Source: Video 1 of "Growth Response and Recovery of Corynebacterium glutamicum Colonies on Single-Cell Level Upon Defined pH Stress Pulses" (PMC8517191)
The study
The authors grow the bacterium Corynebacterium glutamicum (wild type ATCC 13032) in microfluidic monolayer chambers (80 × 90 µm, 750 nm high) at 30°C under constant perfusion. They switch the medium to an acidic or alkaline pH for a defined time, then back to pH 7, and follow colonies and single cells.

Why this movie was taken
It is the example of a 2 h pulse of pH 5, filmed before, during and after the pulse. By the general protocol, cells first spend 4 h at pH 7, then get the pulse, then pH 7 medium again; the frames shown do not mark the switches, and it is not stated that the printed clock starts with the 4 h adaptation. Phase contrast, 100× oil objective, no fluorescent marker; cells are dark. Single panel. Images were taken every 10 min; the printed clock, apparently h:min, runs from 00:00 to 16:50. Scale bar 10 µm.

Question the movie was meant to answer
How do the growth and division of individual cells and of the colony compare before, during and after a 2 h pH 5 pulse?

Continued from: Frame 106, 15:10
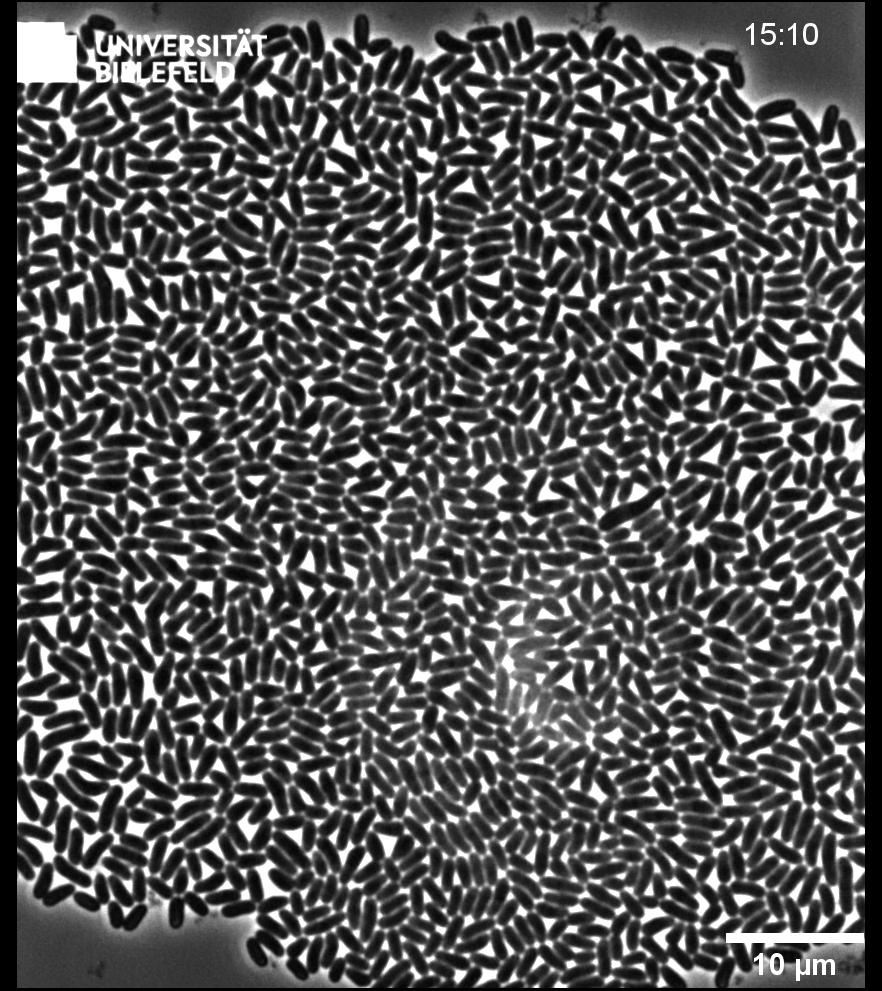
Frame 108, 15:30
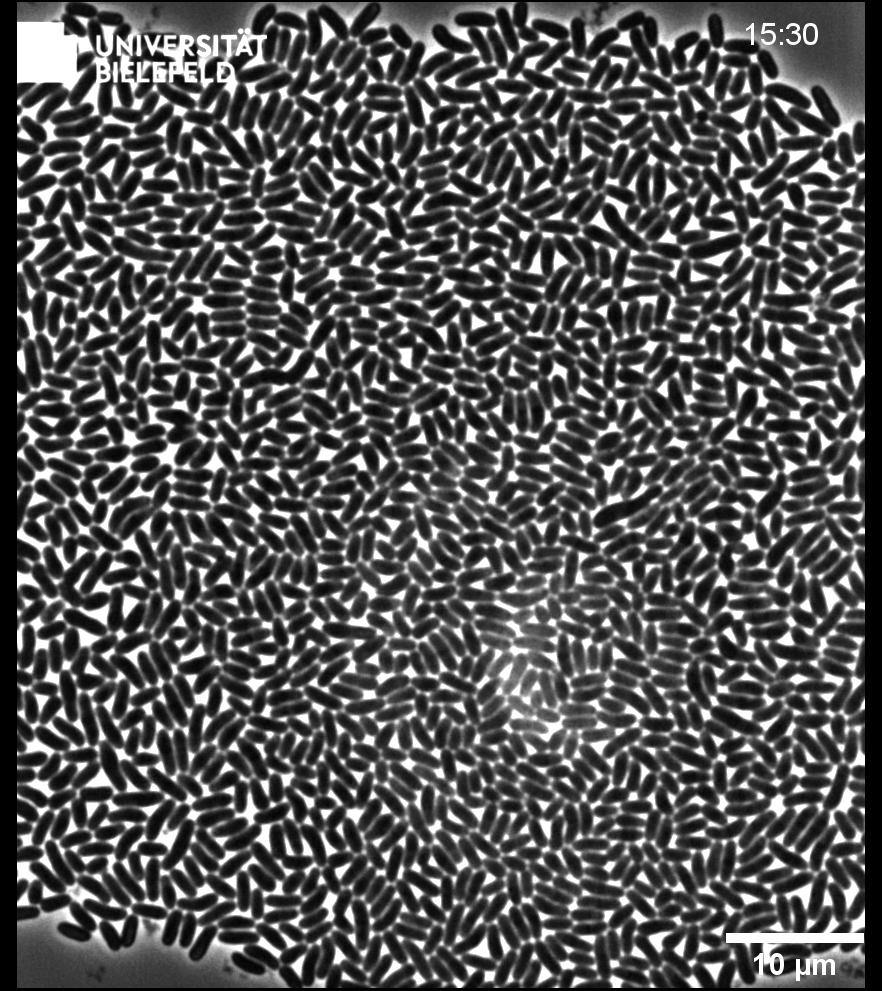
The colony keeps growing, and with little open space left in view, cell displacement now reports growth better than area does. A long, S-shaped cell between the club-shaped rod and the crowded flank is carried about 5 µm toward that flank, about 2.5 µm per frame, while the club-shaped rod hardly moves. Their separation rises by about a fifth, from roughly 22 to 27 µm. A 1.5 h doubling adds about 17% to area in 20 min, so sustained growth funnelled mainly along this axis could account for most of it, with sliding perhaps adding more.

The lower rim again yields in turns: its outer end advances mostly by 15:20, then the bay beside it by about 2 µm. A V-shaped pair there moves outward together, so its angle is no new division. Gaps at the opposite imaged edge also fill.

The S-shaped cell looks undivided, but 20 min is too short to call it arrested. The club-shaped rod is about 5.5 µm long after 210 min, only about a tenth longer than at 12:00. Over two doubling times, growth has therefore nearly but perhaps not quite stopped, and division has failed completely.

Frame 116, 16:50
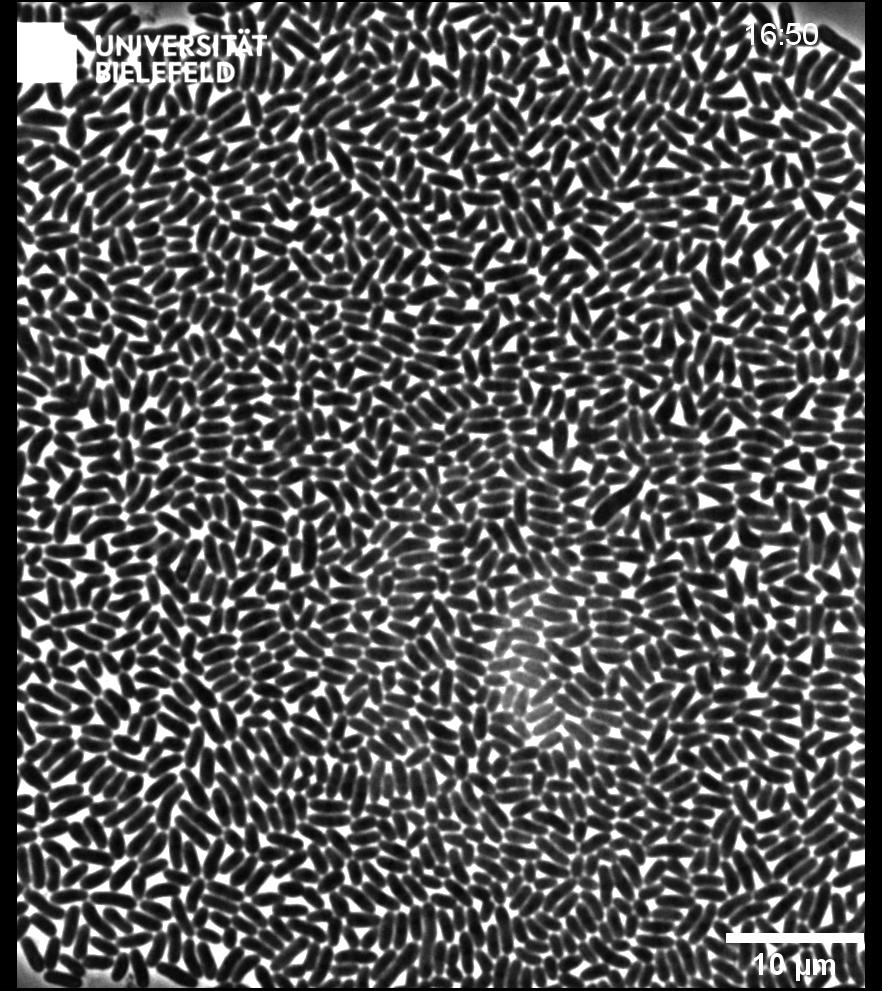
The colony grows until it fills nearly the whole imaged area, so the layer now exports new cells instead of merely widening. Between 15:30 and 16:50 the upper rim passes the imaged edge except at small corner openings, and the lower bay nearly fills. Gaps open along the crowded flank around 16:10 to 16:20 and close by 16:40. Cells there were probably pushed or carried away faster than neighbours could replace them, until growth from behind refilled the space.

The S-shaped cell becomes sharply hooked by 15:40 and is later lost among angled neighbours, so it may have divided, but this is not resolved. The club-shaped rod is still about 5.5 µm long and undivided after 290 min, roughly three doubling times.

Nearly all other cells are short, dark and intact. Overall, the pH 5 pulse stopped growth for about two hours, the colony needed about two more to regain full pace, and a few exposed cells never visibly resumed growth. Those early failures follow directly from the pulse. The later arrest of the club-shaped rod, which had grown well after the acid, does not.

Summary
*C. glutamicum* rods elongate, divide and often snap into V-shaped pairs; in other work, wall insertion is polar. In this shallow chamber their summed growth pushes a single-layered colony outward. Six founders first lengthened without dividing, then reached about 36 cells by 04:30, with cell area doubling about every 1.5 h. From about 04:10 to 06:00 cell area was flat, and an isolated pair stalled too, as expected if acid lowered internal pH. In other work, proton motive force holds to about pH 4.5 [PMC2807442], so energy collapse is less likely. The first division followed by 06:10, but full pace returned only at about 08:00. By 10:10 there were roughly 160 to 180 cells, and area then doubled every 1.4 to 1.5 h until 13:20. Afterwards cells left the imaged area, so displacement and visible divisions became the evidence for growth. By 16:50 short, dark, intact cells nearly filled the view. At least four acid-exposed cells were never seen to grow again, and two other rods stalled later.

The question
The movie answers it well for the colony and partly for single cells. Before the pulse (00:00 to 04:00), cells grow and divide. During it (about 04:00 to 06:00), elongation stops in the colony and the isolated pair, without lysis or obvious filaments; one separation is still completed by 04:30. Afterwards, the colony restarts gradually, with doubling times of about 3.7 h after 06:20 and 2.1 h after 07:20, and then grows at the pre-pulse rate. The pulse costs nearly 3 h: 2 h of arrest plus the slow restart. Single cells differ: most lengthen and divide, but the isolated pair, one rim rod and one interior rod do not. The paper's table likewise lists 8 of 117 cells without growth after this pulse. The switch times are not marked, but the 6 h pulse movie stops growing at the same clock time and restarts about 4 h later, which supports them. Complete lineages in the dense colony, and whether the non-growers are dead, remain unresolved.

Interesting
1. Some acid-exposed cells stay arrested beside dividing neighbours. One pair member lost density at 05:20 and regained it after the pulse, the other turned pale from about 08:50, and an interior rod shrank from about 2.4 to 1.8 µm and paled near 09:20. Lasting membrane or wall injury is plausible. A pH reporter with a membrane-integrity dye, and cell age and length at the pulse, would test who fails and why.

2. The slow restart could mean that every cell regains speed gradually, or that cells wake at different times. Both probably contribute, since some lengthen by 06:40 and others lag. Tracking every exposed cell from 06:00 to 08:00 would separate these.

3. The club-shaped rod was born around 09:00, grew to about 5 µm by 11:30 and then stayed undivided for over five hours, lengthening by only about a tenth. Failed septation is likely; direct acid arrest is not. DivIVA, DNA and membrane labels with an unpulsed control would show whether such failures occur without acid.

4. The rim advances in local steps, while displacement accumulates away from a nearly still region. Sheet-wide growth released by slipping probably explains this. Cell tracking at one-minute intervals would separate slipping from local growth bursts.

